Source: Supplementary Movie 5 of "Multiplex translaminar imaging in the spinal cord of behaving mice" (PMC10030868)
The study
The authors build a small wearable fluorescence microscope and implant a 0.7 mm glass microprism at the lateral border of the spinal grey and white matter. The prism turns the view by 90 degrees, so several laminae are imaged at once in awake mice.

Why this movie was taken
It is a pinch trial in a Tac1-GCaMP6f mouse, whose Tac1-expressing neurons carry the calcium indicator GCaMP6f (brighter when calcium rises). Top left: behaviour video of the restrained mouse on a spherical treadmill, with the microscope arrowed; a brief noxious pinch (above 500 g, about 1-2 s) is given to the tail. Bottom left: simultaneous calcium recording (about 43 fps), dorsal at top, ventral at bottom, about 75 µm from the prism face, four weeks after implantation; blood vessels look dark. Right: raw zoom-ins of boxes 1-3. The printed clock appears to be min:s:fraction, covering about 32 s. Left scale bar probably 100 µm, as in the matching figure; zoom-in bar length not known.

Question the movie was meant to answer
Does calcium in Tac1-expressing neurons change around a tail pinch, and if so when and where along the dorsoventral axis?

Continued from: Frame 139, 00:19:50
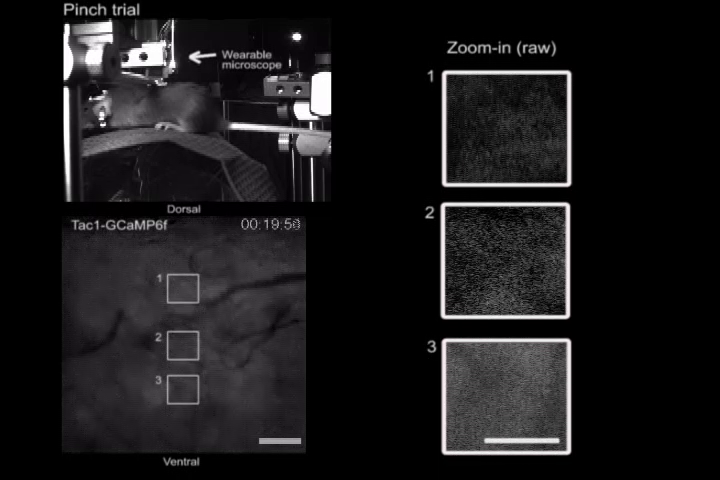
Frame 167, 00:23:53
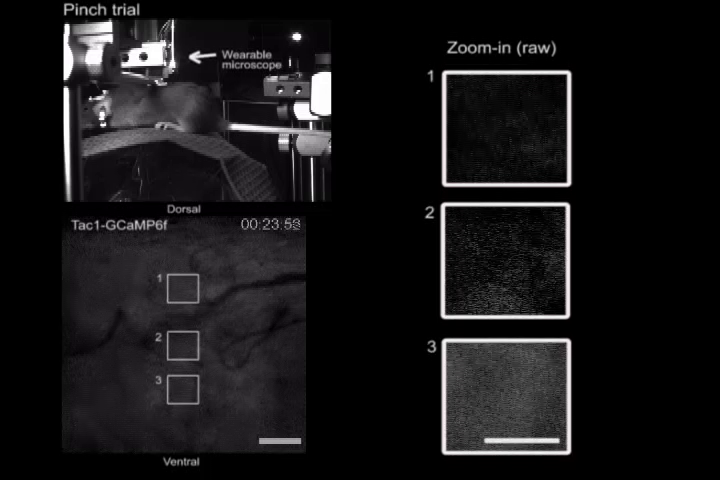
Tac1-expressing neurons are mostly quiet again through these four seconds, with no return of the broad, patchy response seen around the pinch. Two small sites are exceptions. A soft spot in the ventral corner of box 1 lights up from about 20.5 to 20.9 s. A second spot, ventral to box 3 and on the side away from the fine vessel loop, brightens from about 20.3 s and fades by about 21.5 s; it had also glowed weakly as the main response was ending. Both rise while the tissue around them keeps dimming and the vessels stay put, so brief bursts in single cells or neurite clusters are more likely than a depth shift. The mouse makes a small forward shift of trunk and paw at about 20 s, just before, so movement-related input is as plausible as spontaneous firing or afterdischarge.

The tissue otherwise keeps dimming. This decline outlasts the usual sub-second decay of GCaMP6f after brief firing, so calcium clearance is probably not its main cause. Baseline drift or video processing fits better; increased blood absorbing more light is a guess.

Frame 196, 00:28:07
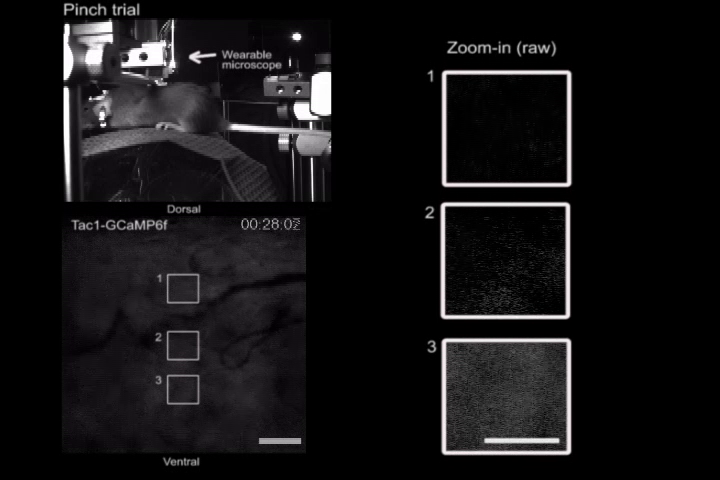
Tac1-expressing neurons stay quiet through these four seconds, now about eleven seconds after the grip was released, and no cell body or neurite shows a distinct calcium rise at any level. This supports a main response confined to the period around the pinch, with no visible delayed wave. Box 1 has become almost black, however, because most of it has reached the floor of its display, so weak or sparse firing there could go unseen.

The slow dimming continues. It looks strongest in boxes 1 and 2, but the wide view falls by similar amounts at all three levels, so the difference comes mainly from how each enlarged box is displayed and not from laminar changes in activity. The vessels keep their course and the fine loop remains defined. A decline this long and this even fits baseline drift better than GCaMP6f shedding calcium.

The patch at the ventral edge of box 2 flickers but persists, which fits resting indicator better than lasting activity. The mouse holds its posture, hindlimb planted and tail straight, so no visible motor reaction accompanies this quiet period.

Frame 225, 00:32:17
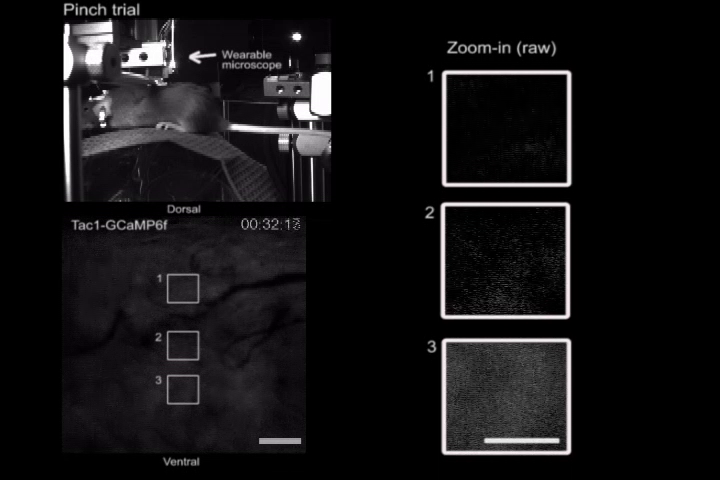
Tac1-expressing neurons stay at rest through the last four seconds, ending about fifteen seconds after the grip was released. No cell body or neurite in the boxes shows a calcium rise that outlasts the flicker between moments. The patch at the ventral edge of box 2 waxes and wanes without a trend, and the faint glow in the ventral part of box 1 is too weak to call firing. The mouse holds its posture, so no visible movement is driving these circuits.

The slow dimming continues in the wide view, by about a tenth, although boxes 1 and 2 seem to have levelled off. They are at the floor of their display, so they could hide weak signals; the vessels, including the fine loop, keep their course.

Over the whole trial, Tac1 neurons probably responded in a patchy way at dorsal and more ventral levels, starting at about 14 to 15 s as the forceps closed, peaking at about 16.7 to 17.3 s and fading by about 19 s. That timing follows the grip and begins before the mouse moves, which fits nociceptor input, with movement and focus as possible contributors later.

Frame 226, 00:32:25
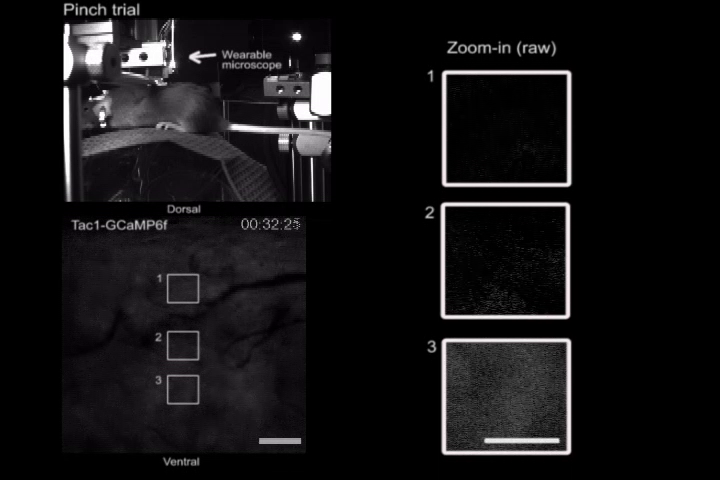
Tac1-expressing neurons remain at rest as the recording ends, with no cell body or neurite brightening over this last tenth of a second or less. Boxes 1 and 2 look marginally darker and box 3 slightly more mottled, but these differences are no larger than the earlier flicker. GCaMP6f also usually takes longer than this to lose calcium after firing, so they should not be read as neurons falling silent. The patch at the ventral edge of box 2 is still there, which again fits resting fluorescence.

The main vessels and the fine loop hold their course, and the mouse stays still with its tail straight, so neither cord displacement nor a visible reflex intrudes. The trial therefore closes without a visible late response, although weak firing in the nearly black box 1 could go unseen.

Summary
In other work, noxious tail pressure fires nociceptors, whose dorsal horn terminals excite local circuits, including Tac1 neurons; calcium entering active neurons brightens GCaMP6f. In this trial, Tac1-expressing neurons were quiet at first. Open forceps reached the tail at about 8 s and straddled it until about 14 s; over this time fluorescence only swelled and sank evenly across the field. The jaws then closed, from about 14 s to 16.7 s, and fluorescence climbed with them, becoming patchy by 15 s while the mouse was still. The trunk began to shift at about 15.8-16 s. Two spots in dorsal box 1 and a band flanking ventral box 3 were bright by 16.4 s. Box 2 peaked at about 16.7 s, box 1 at 17 s and box 3 at 17.3 s. The jaws reopened by 17.1 s, when the hindlimb had stepped and the treadmill turned, and the main focal signals ended by 19 s. Two small sites flickered near 20.3-21.5 s, just after a slight movement. Fluorescence sank below its starting level.

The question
Yes, with limits on cause. Tac1-GCaMP6f fluorescence rises during the pinch, starting at about 14-15 s, peaking at 16.7-17.3 s and largely gone by 19 s. The response spans the imaged dorsoventral range: it is strongest in and beside dorsal box 1 and in a band at the level of box 3, with box 2 more diffuse. It begins while the jaws are closing and about a second before clear body movement, which favours nociceptor drive for its onset; movement overlaps its peak. The vessels stay within about 2 µm in the image plane, so sideways displacement is not the cause, although depth shifts are not excluded. Force is not shown, the two displays refresh at different moments, and the printed fractions of a second are blended, so exact latency and laminar order cannot be measured. One trial cannot establish cause.

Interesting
First, the signal grew step by step as the forceps tightened and fell once they opened, whereas about six seconds of open-jawed contact gave no patterned response. In other work, dorsal horn neurons' calcium transients grow with pinch pressure and last about as long as the pinch (PMC4853475), and about half of excitatory substance P neurons are activated by pinch (PMC5302415). Tac1 neurons may therefore grade their calcium with force and answer light touch poorly. Confidence is moderate; a force-sensing pinch, with brush and graded pressure in separate trials, would test it.

Second, a patch in box 3 kept brightening to about 17.4 s while boxes 1 and 2 dimmed, after the jaws had opened and the hindlimb had stepped. Some ventral Tac1 neurons may follow movement, proprioception or release more than nociception. Confidence is low to moderate; compare pinch with spontaneous running and pinch under light anaesthesia, using a calcium-independent reference fluorophore.

Third, the whole field ended well below its starting fluorescence, by similar amounts at each level; boxes 1 and 2 look worse only because their display reaches its floor. The same paper's astrocyte running trial also darkens over its early part without any pinch, so drift or processing is likelier than reduced tonic firing. Confidence in a biological cause is low; no-pinch Tac1 trials of equal length would separate these.

